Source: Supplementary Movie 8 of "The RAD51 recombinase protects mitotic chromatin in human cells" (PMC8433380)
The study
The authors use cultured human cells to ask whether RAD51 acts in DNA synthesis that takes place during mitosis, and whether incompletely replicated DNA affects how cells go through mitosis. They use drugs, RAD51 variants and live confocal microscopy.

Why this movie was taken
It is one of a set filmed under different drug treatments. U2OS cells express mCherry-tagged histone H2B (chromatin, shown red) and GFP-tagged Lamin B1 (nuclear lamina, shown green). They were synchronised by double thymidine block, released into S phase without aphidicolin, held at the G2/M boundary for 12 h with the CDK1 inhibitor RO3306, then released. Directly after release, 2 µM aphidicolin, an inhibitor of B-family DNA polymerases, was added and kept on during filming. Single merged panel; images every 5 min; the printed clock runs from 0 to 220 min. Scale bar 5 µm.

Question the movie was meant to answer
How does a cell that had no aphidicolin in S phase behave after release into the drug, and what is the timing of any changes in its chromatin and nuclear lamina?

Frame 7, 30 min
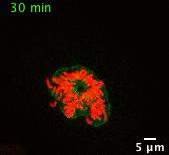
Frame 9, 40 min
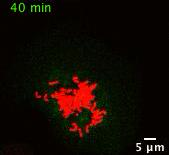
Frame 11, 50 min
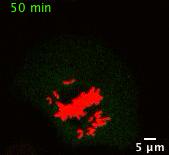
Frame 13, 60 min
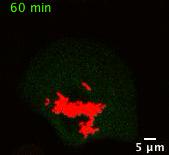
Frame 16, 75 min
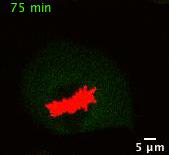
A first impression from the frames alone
Slow alignment and long metaphase without aphidicolin in S phase. Seen: the Lamin B1 shell ruptures at 25-30 min, stragglers remain until 65-75 min, and sisters separate only at 105-110 min. Earlier notes put the vehicle-treated cell at 25-35 min from envelope breakdown to anaphase. Inference: either polymerase inhibition in G2/M disturbs the approach to anaphase even after bulk replication, or residual RO3306, imaging or natural variation does. The delay has two parts, late congression (about 45 min) and about 30 min at a plate, which may have different causes.

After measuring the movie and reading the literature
A slow division within the normal range
This one cell really did take about 75-80 minutes to line up and separate its chromosomes, but the paper's own measurements of 150 cells per group show that divisions this slow also occur without the drug, which by itself did not slow the typical cell.

The test that would decide the cause, timing alignment and metaphase separately in many matched cells, could not be run; what follows rests on one cell and a published distribution.

The cell in Supplementary Movie 8 does spend long between nuclear envelope breakdown and anaphase. Its lamina is whole at 25 min, ruptured at 30 and dispersed soon after; the sisters part between 105 and 110 min. That is 75-80 min. Bright chromatin more than 4 µm from the plate made up 44% at 50 min, 21% at 65, 6% at 70 and 2% at 75, then almost none until separation. So 40-45 min went on gathering chromosomes and 30-35 min at the plate. The reader's two-part timing is correct, with one addition: chromosomes slip off the plate again at 90 min.

The measure also finds fast cells. The vehicle cell (Movie 4) and the B02 cell (Movie 6) gather within 10-20 min and divide in 30-35 min. The cell given aphidicolin in S phase (Movie 5) takes about as long as ours, yet aligns within 10-15 min and waits at the plate. Slow alignment was seen in none of these three, which counts against calling it commonplace, though each is a single cell.

The interpretation fails at its comparison. Fig. 5d plots this interval for 150 cells per group. Vehicle cells have a median of about 46 min and whiskers from 25 to 101; cells given aphidicolin only at release have the same median, an upper whisker at 86, and no significant difference. The reader's 25-35 min vehicle cell was among the fastest. Ours is in the slow quarter of both groups. The reader's refuting condition is met for the total, but untested for the two parts, which I did not find timed separately.

Why this cell aligned late is untested. It stayed spread, 1,670 µm2 at 45 min falling to 690 by anaphase, against about 400 in the vehicle cell, so late rounding may have kept chromosomes scattered; but it aligned before rounding ended. Strong light can slow alignment, and RO3306 may linger, but neither is special to this treatment. Low-dose aphidicolin likewise barely changed mitotic timing in RPE1 cells.

One measurement leans the other way. Aphidicolin at release has more very slow outliers than vehicle (12 of 150 dots against 3 of 150 above 100 min; p 0.03-0.07 depending on counting). It is post hoc, and this cell is not among them. The observation is real; the slow total is ordinary, and the population result is already in the paper.

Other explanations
The percentages are for a contribution and may overlap.
(1) Polymerase inhibition slows this cell: about 12%. For: drug present, strands in anaphase (1 cell), mean aberrant mitoses about 40% versus 20% in Supp. Fig. 6h, very scattered and not marked significant; modest mitotic gamma-H2AX with APH-M, but measured after APH-S. Against: same median in 150 cells per group, ns.
(2) Late mitotic rounding keeps chromosomes spread: about 30%. For: cytoplasmic area 1,670 µm2 at 45 min, falling to 690 at 105, against about 380-460 in the quick vehicle cell. Against: alignment was largely complete at 70-75 min with area still 1,300-1,360; Movie 5 aligned in 10-15 min at about 860-1,000 µm2; early areas touch the frame edge.
(3) Light damage: about 15%. For: strong illumination slows alignment and anaphase in RPE1 (PMC10620154). Against: two of the opened movies are fast; laser dose is not in the passage read.
(4) Residual RO3306: about 10%. For: NEBD only about 30 min into the movie, later than in Movies 4, 5 and 6. Against: all U2OS groups share the hold, so it is not specific to APH-M.
(5) Image artefact (drift, focus, clipping): under 3%.

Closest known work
Nearest: PMC8433380 (source, opened): same cells, drug and interval; no group-level delay from APH-M alone, n=150 against 150. It does not split the interval. All that is left as new is the 40-45 / 30-35 min split in one cell.
PMC6687892 (opened): low-dose aphidicolin in RPE1 changed median mitotic timing by no more than 3 min; short-term treatment did not disengage centrioles. Same: little effect on timing. Differs: cell line, dose, exposure in interphase.
PMC6359495 (opened): mis-segregating cells took longer to align, even in controls. Same: late alignment with imperfect anaphase. Differs: no aphidicolin; Kid/KIF4A depletion.
PMC10620154 (opened): strong light delays alignment and anaphase. Same phenotype, different cause.
PMC9226383 (opened): RO3306 itself interferes with DNA synthesis; passages read do not time alignment.
PMC12112338 (opened): RO3306 release in RPE1 without mitotic defects in their hands; they cite others reporting altered mitotic duration.
PMC9066052 (abstract only): misaligned chromosomes wrapped in membranes delay mitosis.

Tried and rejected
Off-plate chromatin fraction across movies: confirms late alignment in this cell; one cutoff only. Cell area as a cause: suggestive, but Movie 6's mask merged a neighbouring nucleus and Movie 5 argues against a simple rule. Total red as a bleaching gauge: confounded by slice and clipping. Digitised tail comparison: borderline, post hoc, and against a wholly null drug effect. Movie 9 as a matched repeat: starts at or after NEBD and has APH-S; its chromosomes align early and leave the plate at about 105-115 min, a different course. Threshold-based chromatin area was not used as evidence of compaction.

